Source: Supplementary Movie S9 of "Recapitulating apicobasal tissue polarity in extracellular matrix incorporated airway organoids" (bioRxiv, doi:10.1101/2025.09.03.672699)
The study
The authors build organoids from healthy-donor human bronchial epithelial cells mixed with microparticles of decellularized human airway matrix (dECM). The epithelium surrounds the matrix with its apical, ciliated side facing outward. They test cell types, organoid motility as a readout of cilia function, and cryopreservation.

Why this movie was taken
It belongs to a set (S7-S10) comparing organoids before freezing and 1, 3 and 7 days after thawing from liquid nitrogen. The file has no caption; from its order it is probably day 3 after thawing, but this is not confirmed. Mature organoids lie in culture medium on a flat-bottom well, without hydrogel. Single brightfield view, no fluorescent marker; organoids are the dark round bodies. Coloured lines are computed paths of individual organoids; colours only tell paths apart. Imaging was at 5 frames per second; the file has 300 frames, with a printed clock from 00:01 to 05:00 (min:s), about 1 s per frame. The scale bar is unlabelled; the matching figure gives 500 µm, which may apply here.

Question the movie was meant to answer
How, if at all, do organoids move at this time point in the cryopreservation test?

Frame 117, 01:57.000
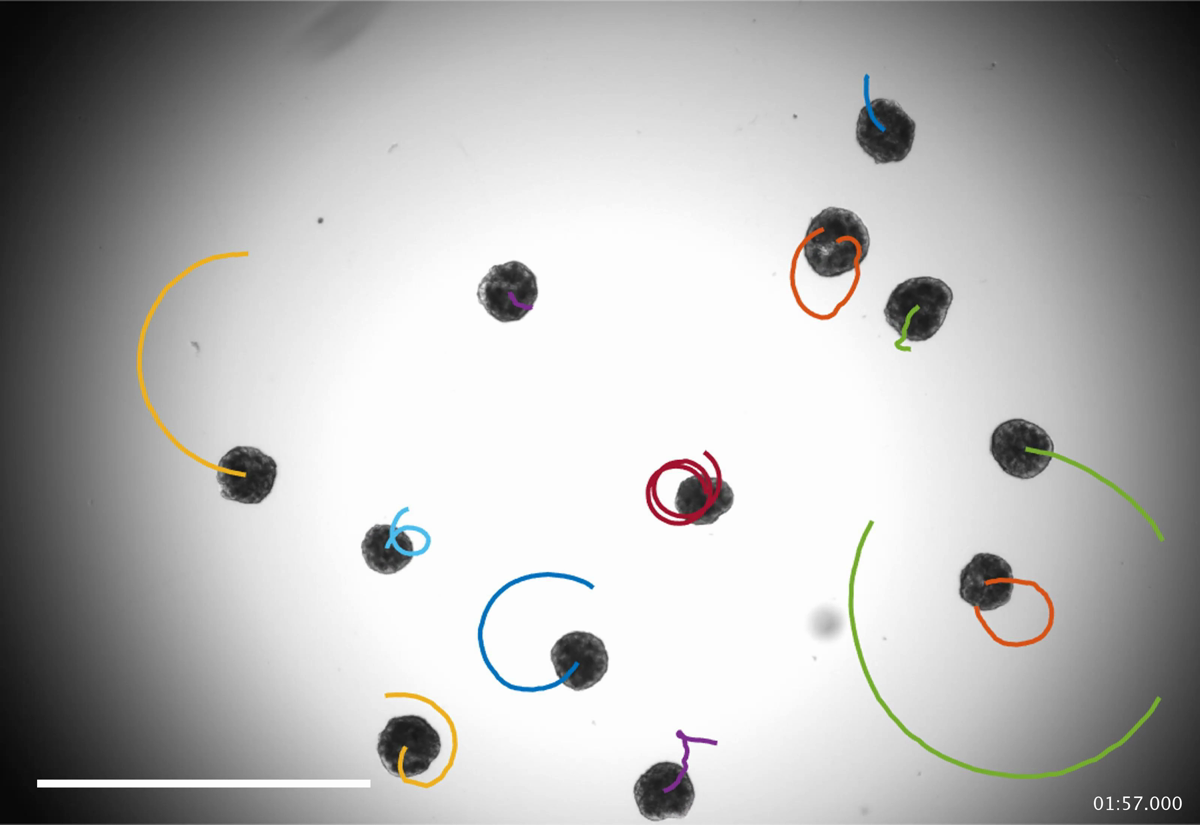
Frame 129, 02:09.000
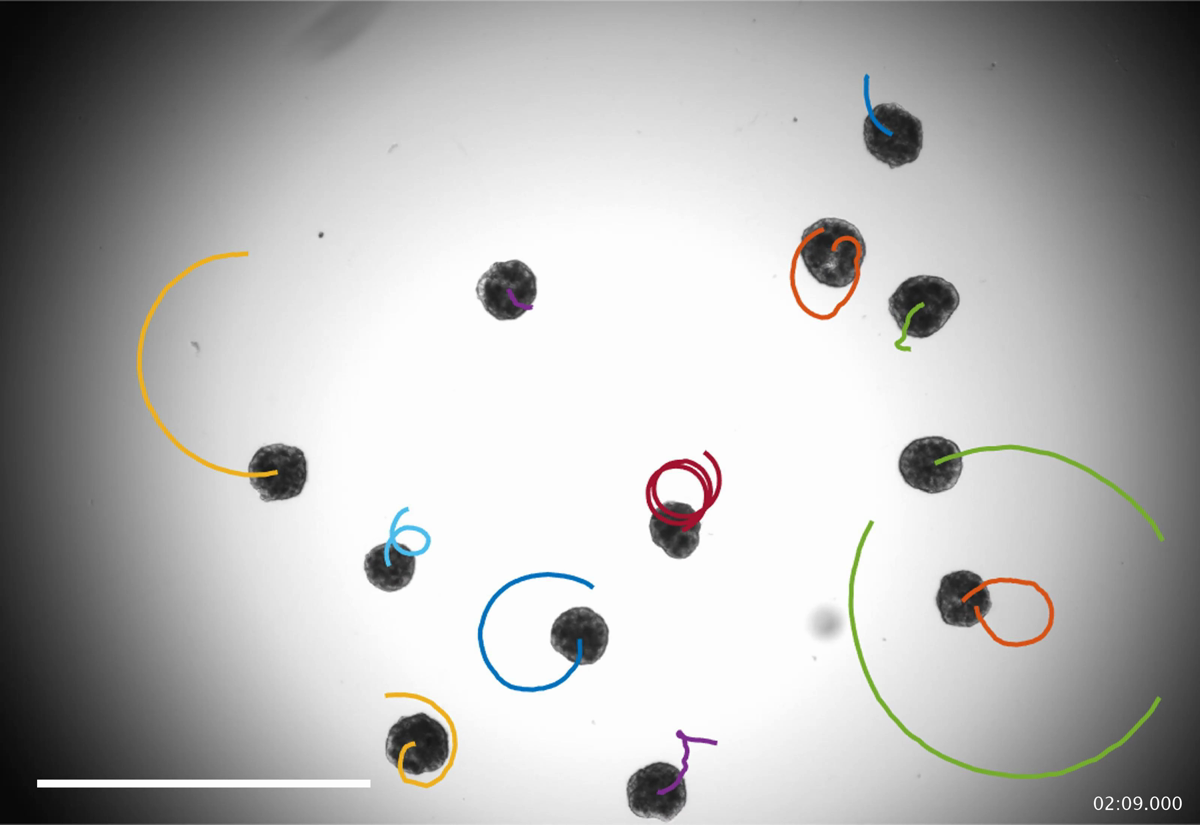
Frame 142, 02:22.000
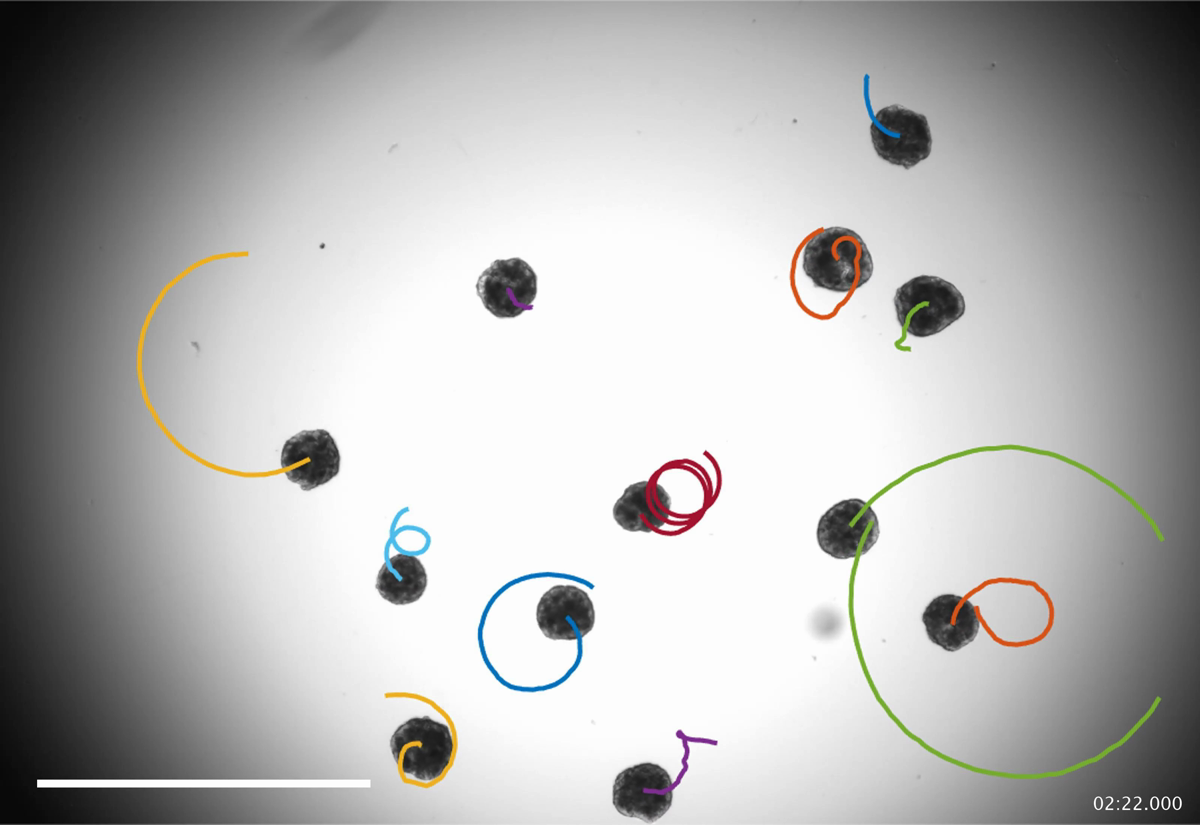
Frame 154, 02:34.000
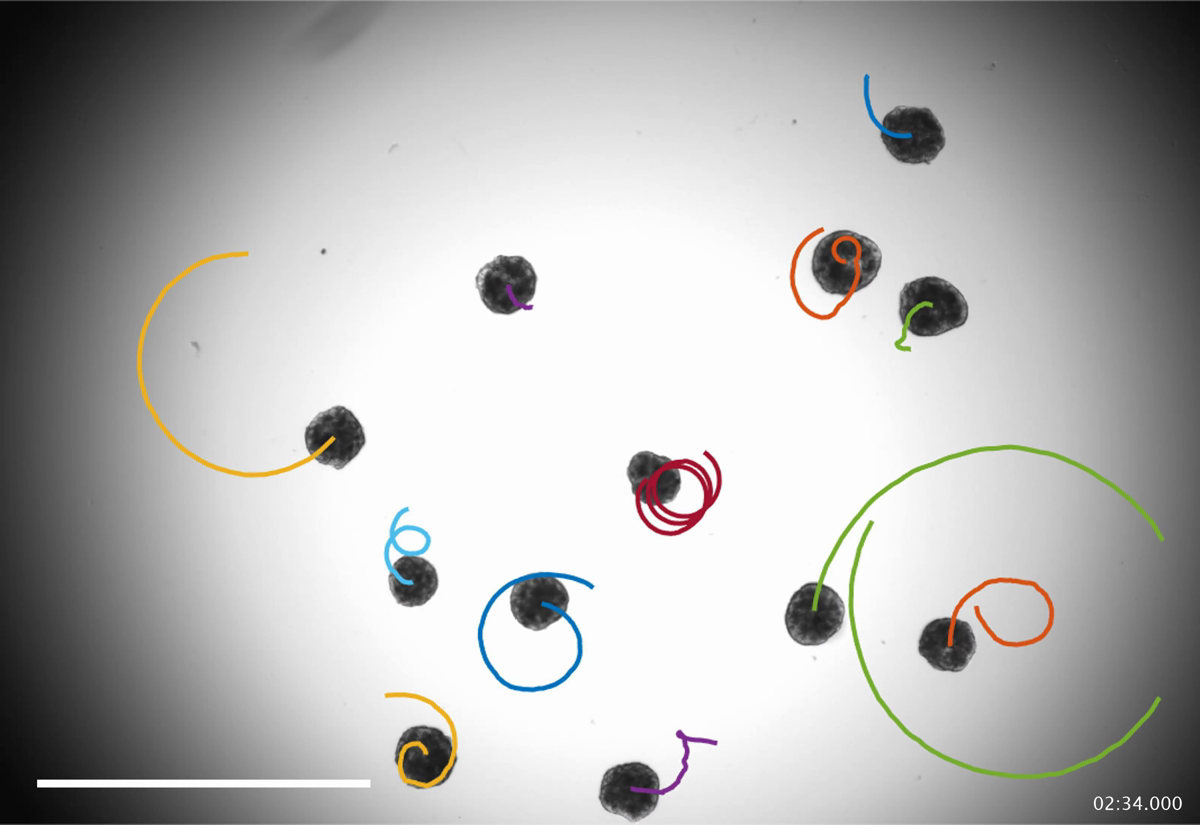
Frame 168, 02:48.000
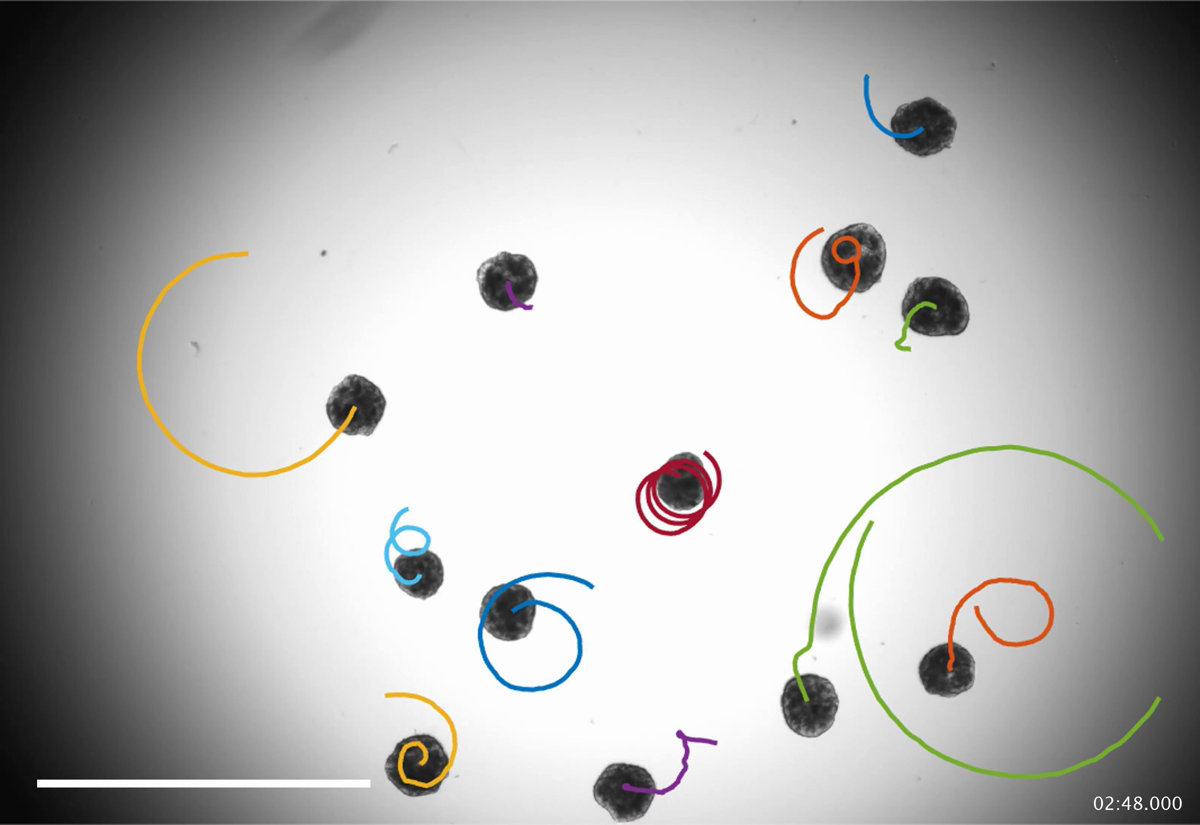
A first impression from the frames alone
One organoid speeds up by roughly 70% while its orbit keeps nearly the same shape. Seen in frames: rough positions from the sheets give about 3 µm/s around frames 112-142, 3.5 around 142-180, 4.2 around 180-214 and about 5 around 248-282 (if the bar is 500 µm). Lap time falls from roughly 115-135 s to about 95 s, yet the later lap lies almost on the earlier one. Established knowledge: at low Reynolds number a body with a fixed propulsion pattern follows the same path at any pace, so scaling all ciliary forces together changes speed and turn rate but not curvature. Inference: this is the signature expected if beat frequency or active output rises across the whole epithelium, rather than a tilt or local loss of cilia. It contrasts with neighbours that slow and change curvature. The notes reported the retraced loop as stability and missed the gradual acceleration.

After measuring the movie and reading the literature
A circling airway organoid speeds up, keeping its loop
One thawed airway organoid that swims in circles slowed down, then sped up by about 30-40% on most of the same stretch of its loop (25-30% averaged over a whole lap) while turning faster nearly in step, so the loop stayed about the same size; only some other organoids show this, and the cause was not tested.

A ball of airway cells covered in beating cilia swims in circles on the bottom of a well. Its speed depends on how hard the cilia push and on drag; the size of its circle depends on where and in which direction they push. If all pushing strengthens equally, or drag drops evenly, it goes round the same circle faster. Beat frequency, height above the plastic and temperature would have to be measured to tell these apart. None can be read from this movie, so the cause is untested.

What is seen concerns one organoid, the blue-tracked one in S9, in the second half of the movie. Raw segmentation gives 2.07 px/frame at frames 112-142 and 3.51 at 248-282, reproducing the reader's 70%. But that compares different parts of the loop and starts near the slowest point. On the same heading one lap apart the gain is 1.28-1.42x at most late headings; whole-lap speed rises 25-30%. Before frame 112 it was slowing and its circle shrank from 69 to about 41 px in radius, so it had no single fixed pattern.

After frame 112 turn rate rises with speed (slope 0.80, r 0.91), and lap radius stays at 41-44 px. The body spins in step with its path. Against pure scaling, the slope is below one, and only 23 of 46 arc pairs pass a joint test of speed change and constant curvature.

Of 20 suitable swimmers in six movies, 7 have at least one arc passing that test, in S9, S7, S8 and S2; 4 sped up and 3 slowed, one in contact. Nine others changed speed by 25% or more without passing, and 4 stayed steady. I computed no chance level, so the signature is occasional, not a rule.

A shared cause is unlikely but not excluded. Six other S9 swimmers slowed on average until about frame 150 and were then flat; one also sped up in step with its turning, and three gained 18-28% at the end while two slowed. Dust mostly stayed still, but may be stuck. A neighbour came within about half a diameter.

The paper averages speed over each video and plots one value per organoid (Fig. 6J). The nearest paper opened, AggreBots, uses turn rate over speed as an average; what is left as new is the change within one track. One closer paper could not be read. This is a modest, real property of the track.

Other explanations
1. Less wall or substrate drag, or release of a mucus tether (about 28%): same constant-radius prediction. For: organoids sit on the well bottom; organoid 0 starts and stops. Against: outline area and focus nearly steady, a weak test. Untested.
2. Rise in beating over the whole epithelium (about 22%): fits proportional speed and turning; untested, and no cilia are resolved.
3. Force layout changed as well as strength (about 25%): lap 1 supports it (radius 69 to 41 px while slowing), as do the sub-unity slope and the 9 of 20 swimmers with non-proportional changes.
4. Flow from neighbours (about 15%): edge gap to organoid 11 fell to about 33 px, a speed dip near 206 comes as it nears it, and they nearly touch by 297-300. Against: at 260 and 280, when speed peaks, the nearest of the four neighbours measured was over 100 px away centre to centre.
5. Temperature, bulk flow or timing (about 10%): unlikely because swimmers did not accelerate together, but 10, 2 and 9 partly did. Most dust specks stay in place; this is weak evidence, as they may be stuck to the plastic.
6. Tracking artefact: rejected, raw segmentation agrees with the authors' traces.

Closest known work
Nearest: PMC11888266 (AggreBots; passages opened): human-airway cilia swimmers, with average speed v, rotation omega and curvature kappa = omega/v per video. Same: loop paths and curvature as that ratio. Left as new: a within-track change of v at nearly fixed kappa; I found none in the passages read. PMC10811512 (Anthrobots; passages opened): 5-h tracks in 30-s periods; circling is the most persistent state (92.1%). Differs: straightness and gyration, which do not isolate speed. PMC12376695 (passages opened): SD of speed and angular speed per track; no proportionality test seen. PMC13507971 (passages opened): protocol for these organoids, no motility analysis found. PMC9356180 (rotating organoids, Wijesekara 2022): could not be read, so not excluded.

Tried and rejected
'About 70%' as a same-place figure: rejected, 1.28-1.42x at most. 'Gradual acceleration' for the whole movie: rejected, V-shaped. 'Unique to this organoid': rejected, 7 of 20. 'Neighbours slow': only partly true, most of the fall is before frame 150 and three gain late. Uniform warming, flow or timing: unlikely, not excluded. Rolling onto another face: not supported, but late frames register poorly under the trace. Checks returned nothing; tracking was rerun. Some tracks in crowded areas or at edges (e.g. S7 9-11, S10 2 and 10) failed or ended early and are not in the count. Changed from my first draft: I had called temperature and flow rejected and said the other swimmers slowed; both were too strong.

